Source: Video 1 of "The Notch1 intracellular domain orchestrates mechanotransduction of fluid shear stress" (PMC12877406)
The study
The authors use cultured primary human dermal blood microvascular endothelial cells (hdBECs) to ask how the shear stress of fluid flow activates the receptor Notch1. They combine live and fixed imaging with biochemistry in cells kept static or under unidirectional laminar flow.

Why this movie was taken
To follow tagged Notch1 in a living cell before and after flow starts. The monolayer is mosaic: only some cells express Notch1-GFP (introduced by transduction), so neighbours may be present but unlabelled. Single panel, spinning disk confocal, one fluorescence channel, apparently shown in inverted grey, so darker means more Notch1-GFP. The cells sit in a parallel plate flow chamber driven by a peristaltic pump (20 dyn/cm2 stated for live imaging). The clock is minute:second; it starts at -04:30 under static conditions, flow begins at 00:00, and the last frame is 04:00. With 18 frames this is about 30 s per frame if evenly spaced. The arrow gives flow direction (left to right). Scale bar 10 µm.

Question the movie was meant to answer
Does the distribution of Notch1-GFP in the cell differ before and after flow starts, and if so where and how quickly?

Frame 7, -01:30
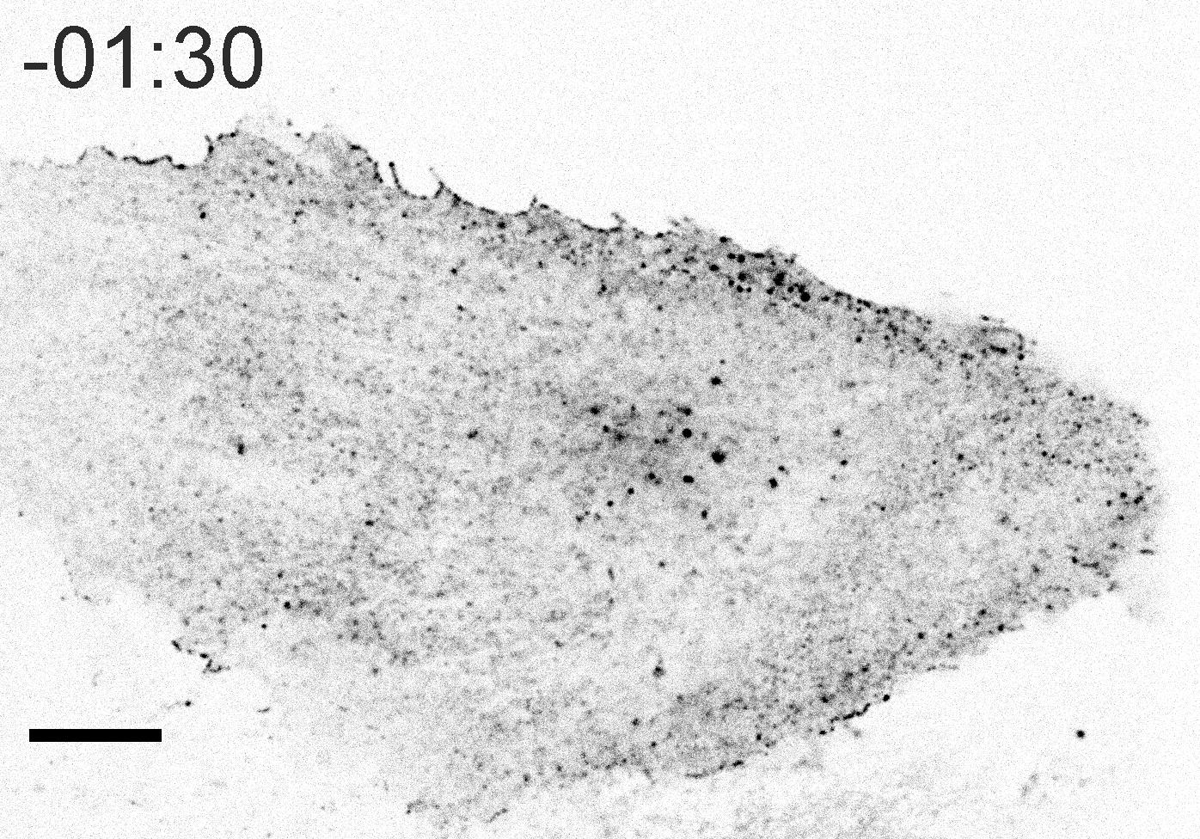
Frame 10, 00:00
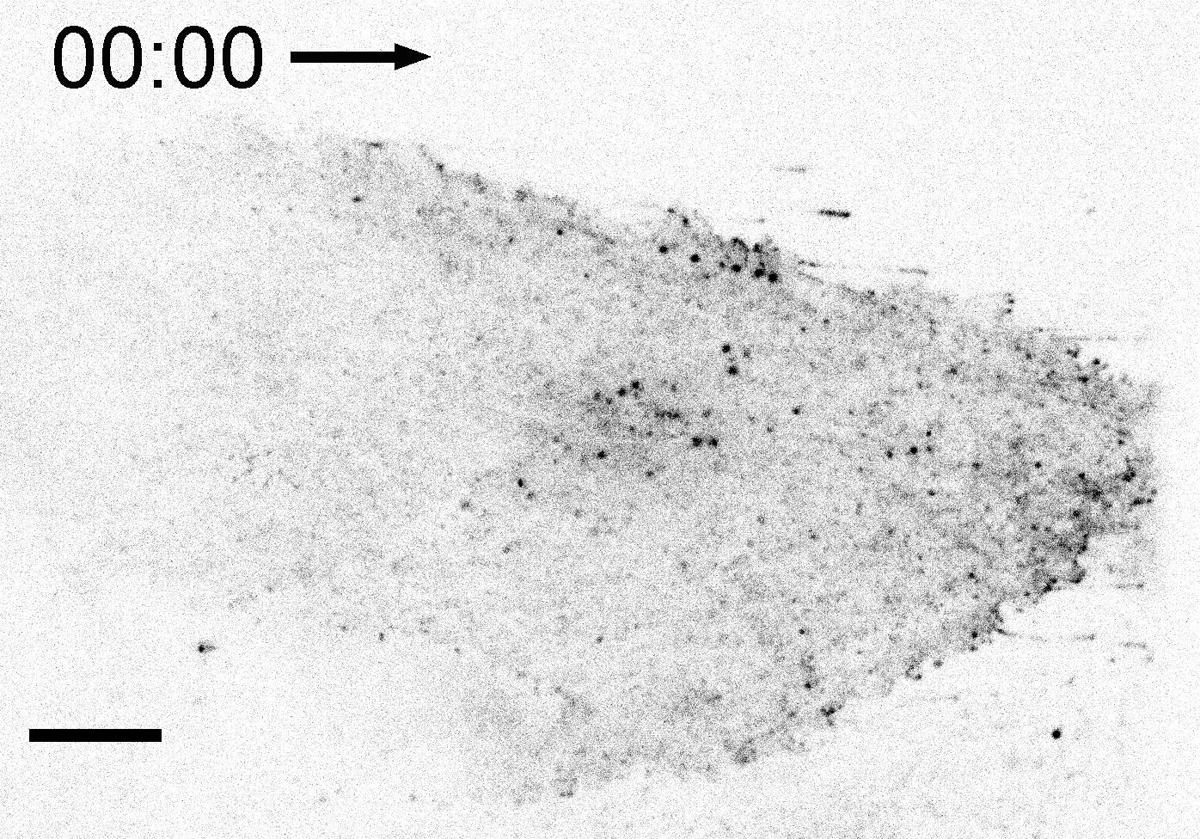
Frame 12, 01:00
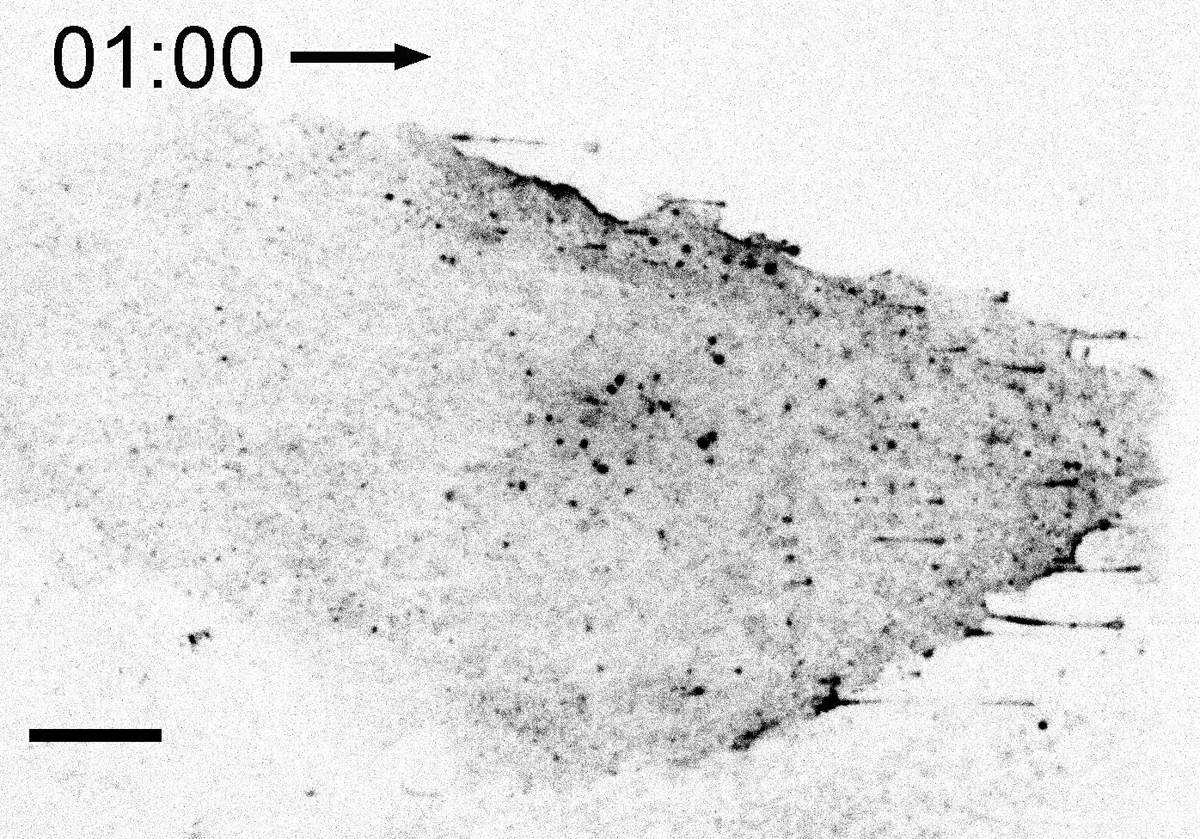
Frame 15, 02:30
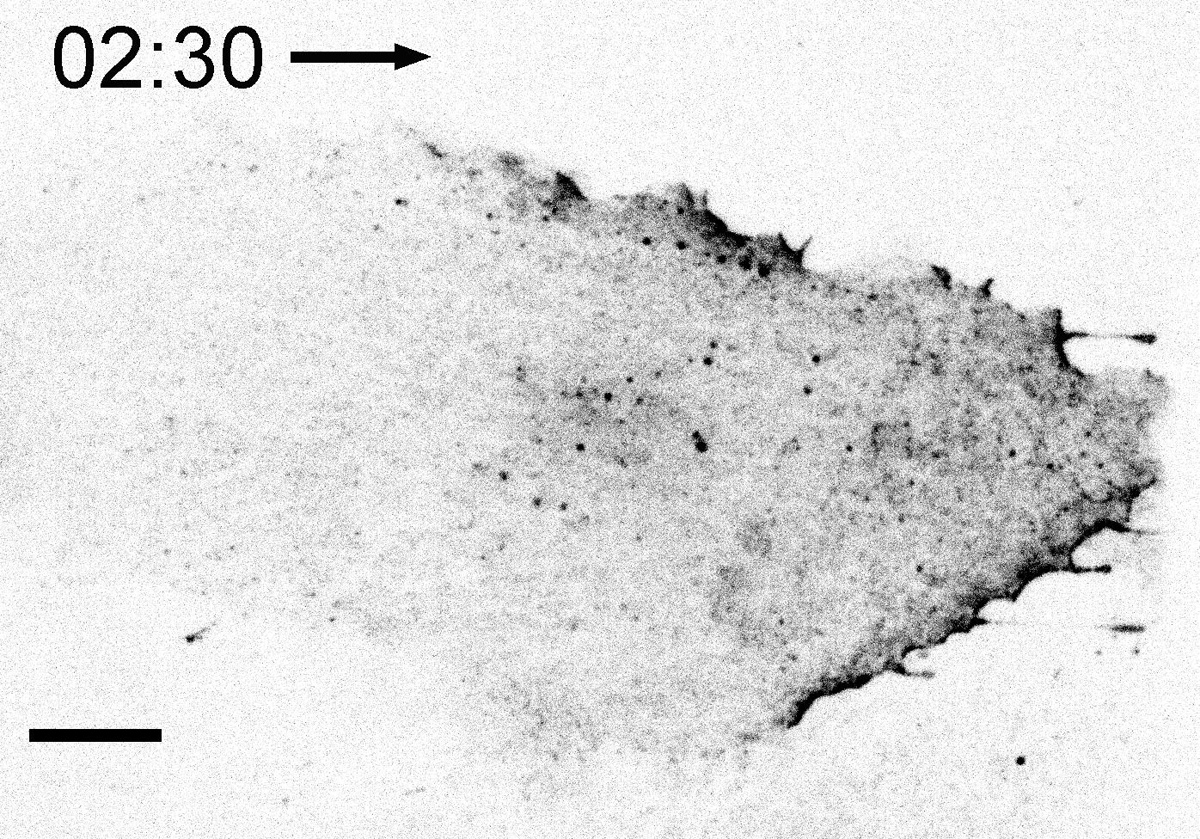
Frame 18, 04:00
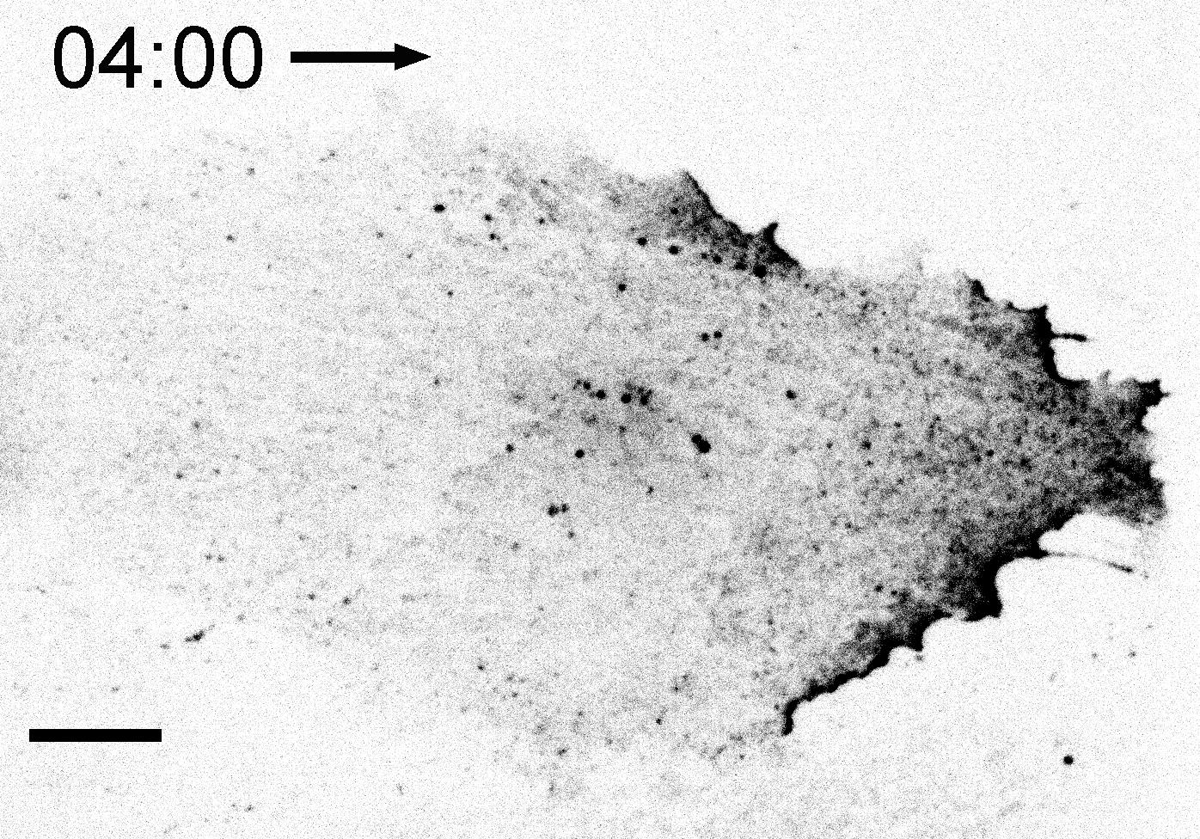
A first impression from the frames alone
Notch1 polarises downstream within minutes of flow and has not plateaued at 04:00. Seen: nine static frames (1-9) show no lasting polarity. From frame 10 the downstream interior is richer than the upstream half (notes: about 1.3-fold before, 2.6 at 00:00, 4.2 at 02:30, 5.4 at 04:00), and a thin rim widens into a cap at constant contrast. Inference: surface Notch1 is carried by shear and held at the cell border. The buildup is faster than new synthesis would be expected to allow, and it is still growing in the last frame. The first step at 00:00 may be partly focal; the later growth is harder to explain that way.

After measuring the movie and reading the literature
Flow gathers Notch1 downstream within minutes
In the one cell filmed, Notch1 builds up at the downstream tip over about four minutes of flow, as the paper already reports, but much of the apparent five-fold polarity comes from the upstream half dimming in a single frame where two differently scaled stretches of movie are joined.

The tests that would settle the cause cannot be run: there is one cell, one flow onset and one optical plane, with no membrane marker. What follows is about that cell.

When flow starts, Notch1 builds up at the cell's downstream end. The downstream half of the interior is 1.28-1.33 times richer than the upstream half in all nine static frames and 2.3-3.6 times richer in all nine flow frames. During flow the tip doubles. Focus alone does not explain this: tip diffuse signal doubles while the contrast of puncta in the same place ends unchanged, in three of three boxes. That separation is clear from about 01:30; before it, both rise together, as refocusing would give.

The amount needs correcting. Frames 9 and 10 are a seam: display gain rises about 1.65-fold, the cell jumps 11 pixels, and interior texture barely correlates. With gain corrected, 60% of in-plane signal vanishes in that step, worst upstream, while a debris spot keeps its brightness. A focus or plane change is likeliest (inference). Against static frames the downstream quarter is higher in only three of nine flow frames, ending at 1.22 times (1.15-1.30 across plausible gains; a lower bound, as the rim saturates). Of three margins only the lower right clearly ends above static, and the upper-mid patch ends below it. The large ratio is mainly upstream dimming.

'Not plateaued' is site-specific. The lower-right rim still rises; the upper-mid patch has been flat since 01:00, and the last three half-cell ratios are level. Timing is uncertain too: Fig 1I labels movie frames 12 and 16 one minute later than the movie does (by eye).

Mechanism is untested. After onset the upstream half stays flat, so the tip is not visibly fed from there. Edge folding may add to the rim, though the apparent shrinkage depends on threshold. In fixed cells, Notch1 without its intracellular domain keeps its ectodomain but does not cap, which speaks against passive drag being enough. The authors leave the mechanism open.

The paper states the finding: polarisation within minutes by translocation in the tagged cell. Mack et al. saw Notch1 polarity re-form within an hour, and VE-PTP is downstream by 5 minutes. The paper's fixed averages are much milder than this cell. Video 2 begins after polarisation, and three of three measured caps fade. The effect is real in kind, already published, and overstated in size; what I add is caveats.

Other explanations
1. Focus, tilt or acquisition change. For: seam; puncta and diffuse fall together, steepest upstream; both recover together in frames 10-12; whole-cell sums jitter (10.0, 12.9, 13.3, 11.6). Against: later tip growth without puncta growth. Whole effect: 0.1; most of the first step: 0.7.
2. Membrane folding or thickening as margins scallop. For: scalloped, ruffled edges and tethers; possible area loss. Against: the area loss depends on threshold, and the gain extends into the flat tip interior. Contributor 0.5; sole cause 0.15. No membrane marker, so untested.
3. Passive shear drag with trapping. For: downstream-pointing tethers, speed. Against: fixed ΔICD and transmembrane-domain controls, though these are end states after long flow. 0.25.
4. ICD-dependent coupling to cortical actin (authors' speculation). 0.45; untested here.
5. Delivery from membrane outside the plane or an internal pool. For: tip gain 2.56 against upstream-half loss 0.12 after onset. Untested; compatible with 3 and 4.
6. New synthesis: unlikely on this timescale (established knowledge).
7. Bleaching or laser change: excluded by the debris spot.
Rivals 2-5 can act together, so these do not sum to one.

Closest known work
Nearest: PMC12877406, the source (opened): same cell, same claim. Left as new here is only a measured time course and its caveats (seam, clock offset, which sites still rise).
PMC5696341, Mack 2017 (opened, passages): Notch1 at the downstream pole of aortic cells, re-polarised within 1 h of reversal; fixed cells, slower sampling.
PMC10086590, VE-PTP (opened, passages): diffuse downstream staining at 5 min of 15 dyn/cm2, dot-like at 30 min; fixed, different protein, same timescale.
PMC11213468, caveolin-1 domains (opened, passages): downstream caveolin-1, F-actin and raft lipid after 48 h; end state, so a downstream cap is not unique to Notch1.
PMC10774230 (not opened, abstract only): VE-PTP polarity varies between aorta and vena cava.

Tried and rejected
Uncorrected before/after intensity: rejected, gain differs about 1.65x (my a check used 1.68, a check/21 used 1.65; a check gives the range). First debris window was wrong and was redone in a check. 'Tip far above static': rejected, 1.22x and 3 of 9 frames. 'All margins gain over static': rejected, only lower-right clearly does. 'Lower-right area shrinks 24%': weakened, threshold-dependent. Focus as sole cause of later growth: rejected by puncta control; focus in frames 10-12: retained. In-plane conservation after onset: rejected. Fig 1I '04:00' as frame 15: rejected on tether position; frame 16 fits. Automatic segment finding in Video 2 found no cut and was not used; caps were read in the overview part only. Searches for another live minutes-scale record at onset found none, limited to open titles and abstracts.

